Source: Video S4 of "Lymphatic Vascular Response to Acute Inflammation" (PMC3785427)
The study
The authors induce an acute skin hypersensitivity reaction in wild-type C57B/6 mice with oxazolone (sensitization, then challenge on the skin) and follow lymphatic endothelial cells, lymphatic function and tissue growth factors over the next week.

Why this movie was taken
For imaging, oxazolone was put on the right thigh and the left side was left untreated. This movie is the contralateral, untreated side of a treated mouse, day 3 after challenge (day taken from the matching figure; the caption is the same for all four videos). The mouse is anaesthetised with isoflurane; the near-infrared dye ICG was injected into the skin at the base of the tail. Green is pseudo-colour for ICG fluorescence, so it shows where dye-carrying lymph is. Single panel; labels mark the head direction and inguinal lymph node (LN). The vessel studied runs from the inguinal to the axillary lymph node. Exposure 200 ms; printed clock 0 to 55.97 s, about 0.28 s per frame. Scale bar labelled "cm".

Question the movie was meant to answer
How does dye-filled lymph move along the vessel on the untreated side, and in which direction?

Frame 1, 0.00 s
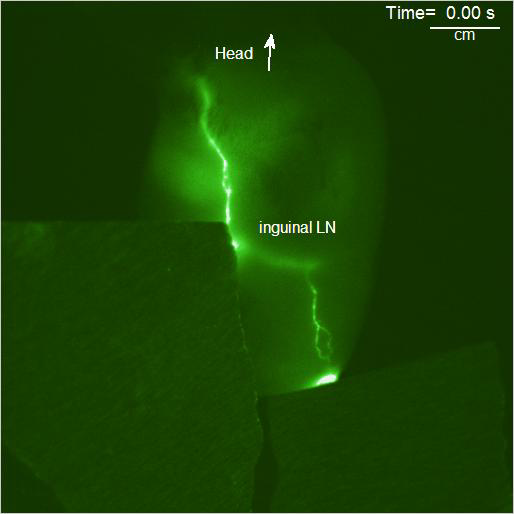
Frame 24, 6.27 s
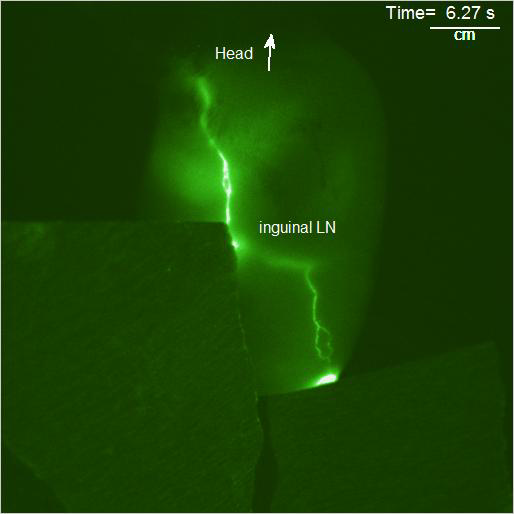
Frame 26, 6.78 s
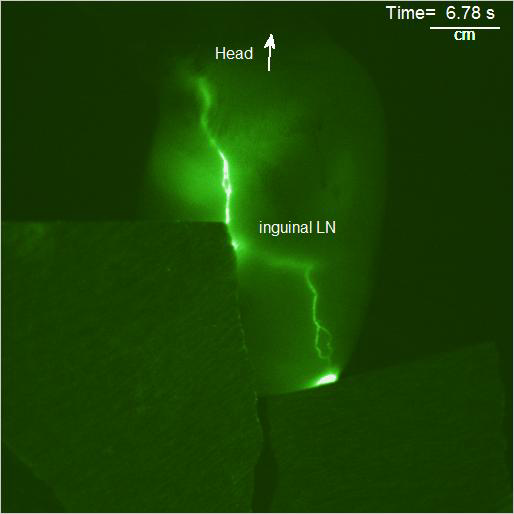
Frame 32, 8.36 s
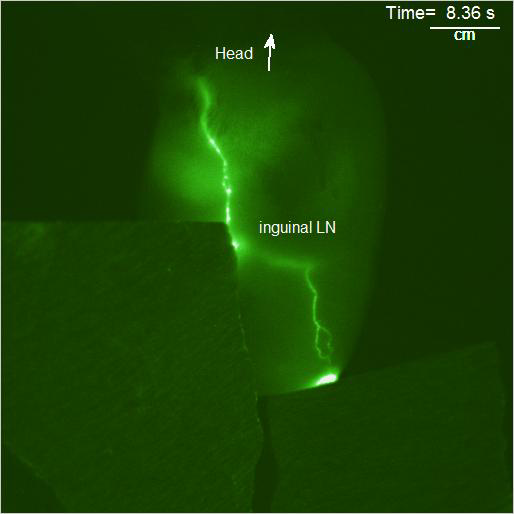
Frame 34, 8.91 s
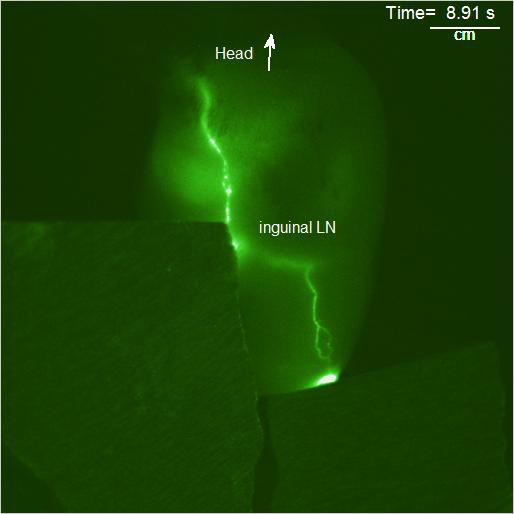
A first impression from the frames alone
The delay between the two pumps drifts from cycle to cycle and includes a skipped beat. Seen, with timings taken by eye: split-segment strokes begin near 7, 15.5, 22.7, 29.9, 37.5, 45.2 and 53.4 s, after one already under way at 0 s. Downstream emptyings start near 4, 16, 24, 34, 41 and 51 s. The delay after the preceding stroke is about 4 s at the start; the stroke at 7 s gets no downstream response before the next stroke. The delay is then under 1 s, about 1-1.5 s, about 4 s, about 3.5 s and about 6 s. Inference: this resembles two oscillators with different natural periods that are weakly coupled and slip in phase, or a conduction delay that lengthens until a beat drops, as in Wenckebach block in the heart. One slip in 56 s cannot separate these from irregular independent firing.

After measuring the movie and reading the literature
Neighbouring stretches of lymph vessel beat out of step
In one anaesthetised mouse, the lower stretch of a flank lymph vessel emptied about every 7.6 s, while the stretch ahead of it emptied less regularly: in 4 of 6 emptyings it started by itself, once running backward, and in 2 it followed the lower stretch.

What cannot be settled comes first. The movie has no vessel diameter or calcium signal, so whether a contraction crosses from one stretch to the next is untested. A test for structured drift was negative: six events give no sign of locking (p 0.76).

What is seen is two rhythms in one vessel. Tailward of a sharp break near the top of the split segment, 8 strokes come every 7.6 s (CV 0.06). Headward of it, 6 emptyings come every 9.5 s on average (CV 0.21). Delays after the preceding stroke are 3.6 s, then one unanswered stroke, then 0.1, 0.9, 4.1, 3.1 and 6.0 s. The first reader's timings hold.

Direction changes their meaning. In 2 of 6 emptyings the front follows an upstream stroke within a second. In 4 of 6 it begins inside the downstream stretch: once at its near end running headward, once from the head end running backward (34.5 to 35.5 s), and twice from the middle, spreading both ways. These patterns survive background subtraction and removal of breath frames with their neighbours. The backward front is nearly simultaneous in its middle, so a passive leak is still possible. A slow impulse from the split segment does not explain beats that start mid-stretch or at the far end, which makes Wenckebach block a poor description, though one dropped beat cannot exclude it. The unanswered stroke was not lost: it refilled the stretch ahead, as 6 of 8 strokes did. Flow ties the stretches (correlation -0.55, rank 0.004).

Several results limit this. Independent firing produces an unanswered stroke in 97.5% of simulations and two near-coincident beats in 13%, so even the two joined beats may be chance. A rest-time rule fits all seven strokes, but also fits 46% of simulated cases with two coincidences.

All three other movies, including pre-treatment, show variable delay at a boundary; two contain an unanswered stroke, while S2 follows one-to-one. Inflammation is therefore not needed, but direction was not measured there.

In the passages read, the paper does not discuss phase. Fig 5D draws forward arrows over about the first 20 s and ends before the backward event, which sits uneasily with its statement that untreated sides show no reflux. Fig S2 shows treated and pre-treatment sides only. The nearest work, PMC12148206, already describes backward, mid-vessel and partly conducted waves ex vivo, and cites in vivo cases. What is left is a beat-by-beat example in an intact flank vessel: a new case of a known kind.

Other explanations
(a) Wenckebach-like lengthening delay to a dropped beat: about 5%. Delays are 3.6, unanswered, 0.1, 0.9, 4.1, 3.1, 6.0 s, not monotonic, and 3 of 4 long-delay beats start mid-stretch or at the far end. Against my rejection: only one dropped beat, and no stroke before 0 s to show the lead-in.
(b) Weakly coupled oscillators slipping in phase: allowed, not shown. Independent firing alone gives an unanswered stroke in 97.5% of simulations.
(c) Fully independent pacemakers, linked by flow only: about as good as intermittent conduction; not separable with 6 events.
(d) Recovery-dependent capture: rest 11.8 and 6.8 s in 2 joined strokes against 2.2-5.9 s in 5 others. Against: 46% of simulations with two coincidences show the same separation.
(e) Emptying triggered at a fixed time after refill: not supported; about 3, 8, 4, 3 and 6 s.
(f) Breathing or blur: not the cause of the timing or direction.
(g) Event 4 as passive backflow through a leaky valve rather than a backward contraction: about 25%. The near-simultaneous middle of its front keeps this open.

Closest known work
Nearest, PMC12148206 (opened at keyword passages): rat mesenteric vessels ex vivo; 63-77% retrograde waves, rare mid-segment starts, waves failing to travel the full length under flow. It cites in vivo work: 93% retrograde in mouse popliteal vessels and 50:50 in rat mesentery. Same: variable origin, direction and extent. Left as new: a beat-by-beat series for two stretches of the intact mouse flank vessel, on a side where the authors report no reflux.
PMC7600536 (opened): mouse vessels ex vivo; controls have at most two pacemaking sites, usually one dominant; Cx45-deficient vessels have several that fail to entrain the segment. Differs: ex vivo, failure in the mutant.
PMC10692214 (opened): model; its introduction cites data that one lymphangion may contract while its neighbour is in diastole.
PMC4785392 (opened): near-infrared imaging of the exposed flank collector and valve cycle; the passages returned do not treat phase.
PMC10473772 (opened): isolated vessels typically show single initiation sites unless damaged or uncoupled.
PMC6456495 (abstract only): entrainment to oscillatory shear.

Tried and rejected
Breath locking: none. Phase locking: none detectable. Fixed refill-to-emptying time: no. Rest-time rule: fits 7 of 7 strokes but not beyond the independent-firing null. Monotonic Wenckebach lengthening: not seen. Restricted to the untreated or inflamed side: variable delay also in S1-S3, but S2 follows 1:1. Excess of unanswered or coincident beats over chance: not found (97.5% and 13%). My earlier S1 delay of 7.2 s was a misassignment. A check failed on an import and gave no data.

